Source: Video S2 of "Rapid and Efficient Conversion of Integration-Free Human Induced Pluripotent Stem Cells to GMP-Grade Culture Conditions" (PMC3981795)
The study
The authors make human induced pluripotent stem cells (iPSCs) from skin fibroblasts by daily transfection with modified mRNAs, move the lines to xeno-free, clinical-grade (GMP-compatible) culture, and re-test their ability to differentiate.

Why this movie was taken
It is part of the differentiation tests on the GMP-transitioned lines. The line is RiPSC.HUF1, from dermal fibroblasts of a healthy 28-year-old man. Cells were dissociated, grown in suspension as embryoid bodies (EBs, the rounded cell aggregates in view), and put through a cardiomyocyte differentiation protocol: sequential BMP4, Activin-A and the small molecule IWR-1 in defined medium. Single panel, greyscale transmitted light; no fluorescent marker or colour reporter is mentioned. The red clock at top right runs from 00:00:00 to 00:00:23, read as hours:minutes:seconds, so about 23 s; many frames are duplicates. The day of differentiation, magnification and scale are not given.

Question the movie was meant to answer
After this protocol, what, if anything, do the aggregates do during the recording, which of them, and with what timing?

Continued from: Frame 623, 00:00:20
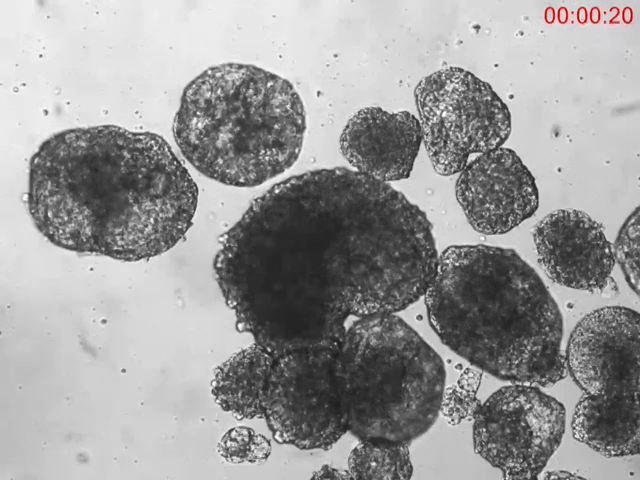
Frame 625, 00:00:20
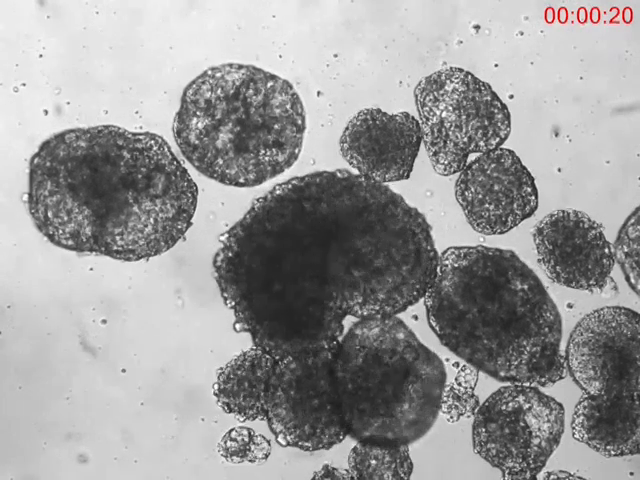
The central cluster contracts again about two seconds after the beat late in second 18, so its slow pacemaker rhythm continues. The largest body's upper margin dips inward and a broad curved band of darker tissue appears inside the free edge of its paler side. This band comes with real margin movement, so it probably reflects compaction by shortening cardiomyocytes rather than blur alone.

The left and middle lobes are drawn toward the right lobe, which loses its streaks, edges outward and compacts the loose clump beside it. The cleft between the largest body and the right lobe also opens deeper. That suggests the two are only partly fused there and slide or pivot against each other, as a passively tilted lobe would, though contraction within the lobe remains possible. Relaxation is not yet visible.

The neighbouring ovoid body, pressed close to the cluster, keeps its shape, and the rounded body below it changes only marginally, so excitation still shows no sign of spreading.

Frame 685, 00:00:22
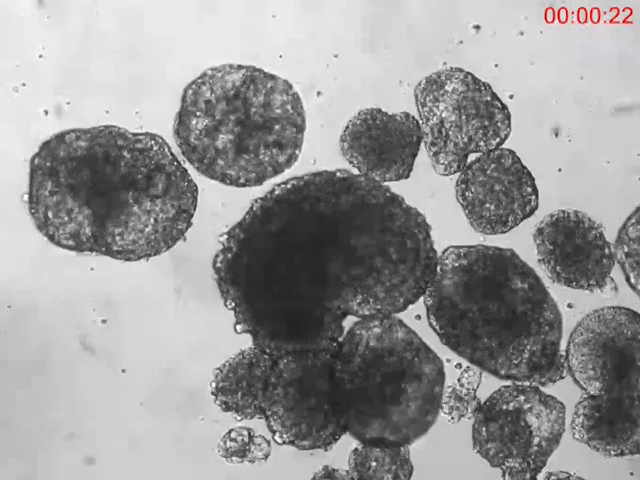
The central cluster relaxes from its contraction late in second 20, rests, and begins another beat late in second 22. Early on, the largest body's upper margin rounds back out and the broad dark band in its paler side disappears while the lobes are still displaced. The left lobe then slides outward, the right lobe's free margin draws back and its streaks return. This order fits relaxation of a cardiomyocyte patch in or near the paler side, with the lobes recoiling later as a passive load. At the very end that upper margin dips slightly again and a curved fold reappears, while the lobes have barely shifted and some streaks remain. Heavy compression makes the fold weak evidence, but the margin dip and the two-second spacing favour a new pacemaker-triggered onset; no recovery is visible yet.

The rounded body below the ovoid one beats again a few tenths of a second before that onset, with its usual spread and shift of core against flank. Four seconds have passed since its last beat, a second long gap. The largest free body's outer patch and the edge body twitch earlier in the interval, and the largest body's rounded neighbour begins a weak twitch at the end, just as the cluster does. The order of the bodies keeps changing, so excitation appears confined within each.

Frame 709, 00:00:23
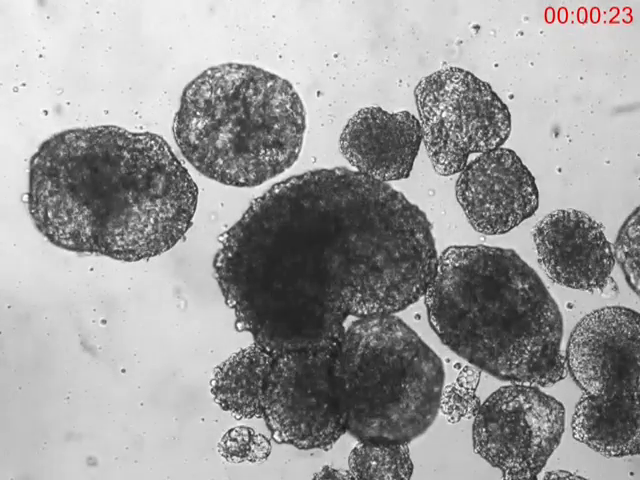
The central cluster completes the contraction that began late in second 22 and then rests, so that tentative onset was a real beat. Early on, the left lobe is drawn in and the right lobe's streaks fade while its free margin edges outward. Over the next several tenths of a second the largest body's upper margin rounds back out, the lobes return, the loose clump lengthens and some streaks reappear. This slower recovery fits calcium reuptake, cross-bridge release and elastic recoil. The largest free body's rounded neighbour also settles from its weak twitch, and the rounded body below the ovoid one is nudged with the cluster's beat.

Across the recording, the cluster has beaten twelve times, every two seconds, about 30 per minute. The simplest reading is a spontaneously paced, electrically coupled cardiomyocyte patch in or near the paler side, with the lobes mostly carried. The rounded body below the ovoid one beats too, eight times at irregular intervals of about 2.2 to 4.3 s, and usually while the cluster rests. The largest free body's outer patch twitches weakly but steadily about every 2.9 s, its rounded neighbour about every four seconds, and the edge body about every three. Several separate bodies therefore probably contain working cardiomyocytes with their own pacemakers. The remaining aggregates show no beat of their own, which does not exclude quiescent or sparse cardiomyocytes within them.

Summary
Several embryoid bodies beat spontaneously, each on its own clock. In other work, pacemaking cells depolarise, gap junctions spread the excitation, and calcium release shortens sarcomeres; here only the movement is seen. The strongest beater is the central cluster, which contracts twelve times, starting just before 1, 3, 5 s and so on to 23 s. The interval is 2.0 s with almost no variation, about 30 beats per minute. In about half the beats the paler side of the largest body moves first, by up to two tenths of a second, then the attached lobes are drawn in or tilted, probably as passive load. Deformation lasts a few tenths of a second, and recoil is slower, fitting calcium reuptake and elastic recovery.

The rounded body below the ovoid one beats eight times, with its core and paler flank shifting against each other for about half a second. Its intervals are irregular, about 2.2 to 4.3 s, and it mostly beats while the cluster rests. Weaker twitches recur in the same place within three more bodies: an outer patch of the largest free body (eight times, steadily every 2.9 s), that body's rounded neighbour (six times, 3.7 to 5.4 s apart), and a partly visible body at the edge (about every 3 s, with one expected twitch not seen). The ovoid body and others near the cluster are only nudged by its beats.

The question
Mostly answered. The central cluster and the rounded body below the ovoid one clearly contract and relax, and at least three other bodies show weak, repeated local twitches that are probably beats. Timing differs between bodies, and their order keeps changing, so they are not paced together. Beating in several separate aggregates strongly supports functional cardiomyocytes from this line. The remaining aggregates show no beat of their own, which does not exclude sparse or quiescent cardiomyocytes. The movie cannot give the cells' proportion, identity or maturity, or the protocol's efficiency.

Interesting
1. The rhythms differ in steadiness as well as rate. The cluster and the largest free body's patch are regular, while the rounded body below the ovoid one has gaps of about four seconds. It may skip beats when its pacemaker fails to excite enough tissue, or simply have few pacemaking cells (low to moderate confidence). Calcium imaging would show whether small calcium signals occur during the gaps.

2. The small body beneath the lobes is pulled toward them about a tenth of a second after each cluster beat and returns over most of a second. Its resting position also advances toward the right lobe, and nearly all of that advance happens across beats, with almost none in the rests between; the remaining gap on one side closes by about 10 s. Repeated beats may therefore ratchet neighbours together and favour fusion (moderate confidence). Electrical coupling of the small body is not excluded. Recordings with and without blebbistatin, which stops contraction, and with gap junctions blocked, would test both.

3. Movement often starts in the paler side of the cluster's largest body. The contractile patch may lie there, but dense tissue could hide earlier motion, and the pacemaker could be elsewhere (moderate confidence). Voltage or calcium mapping would locate the origin, and troponin T staining with sectioning would show whether the quiet lobes and aggregates contain cardiomyocytes.

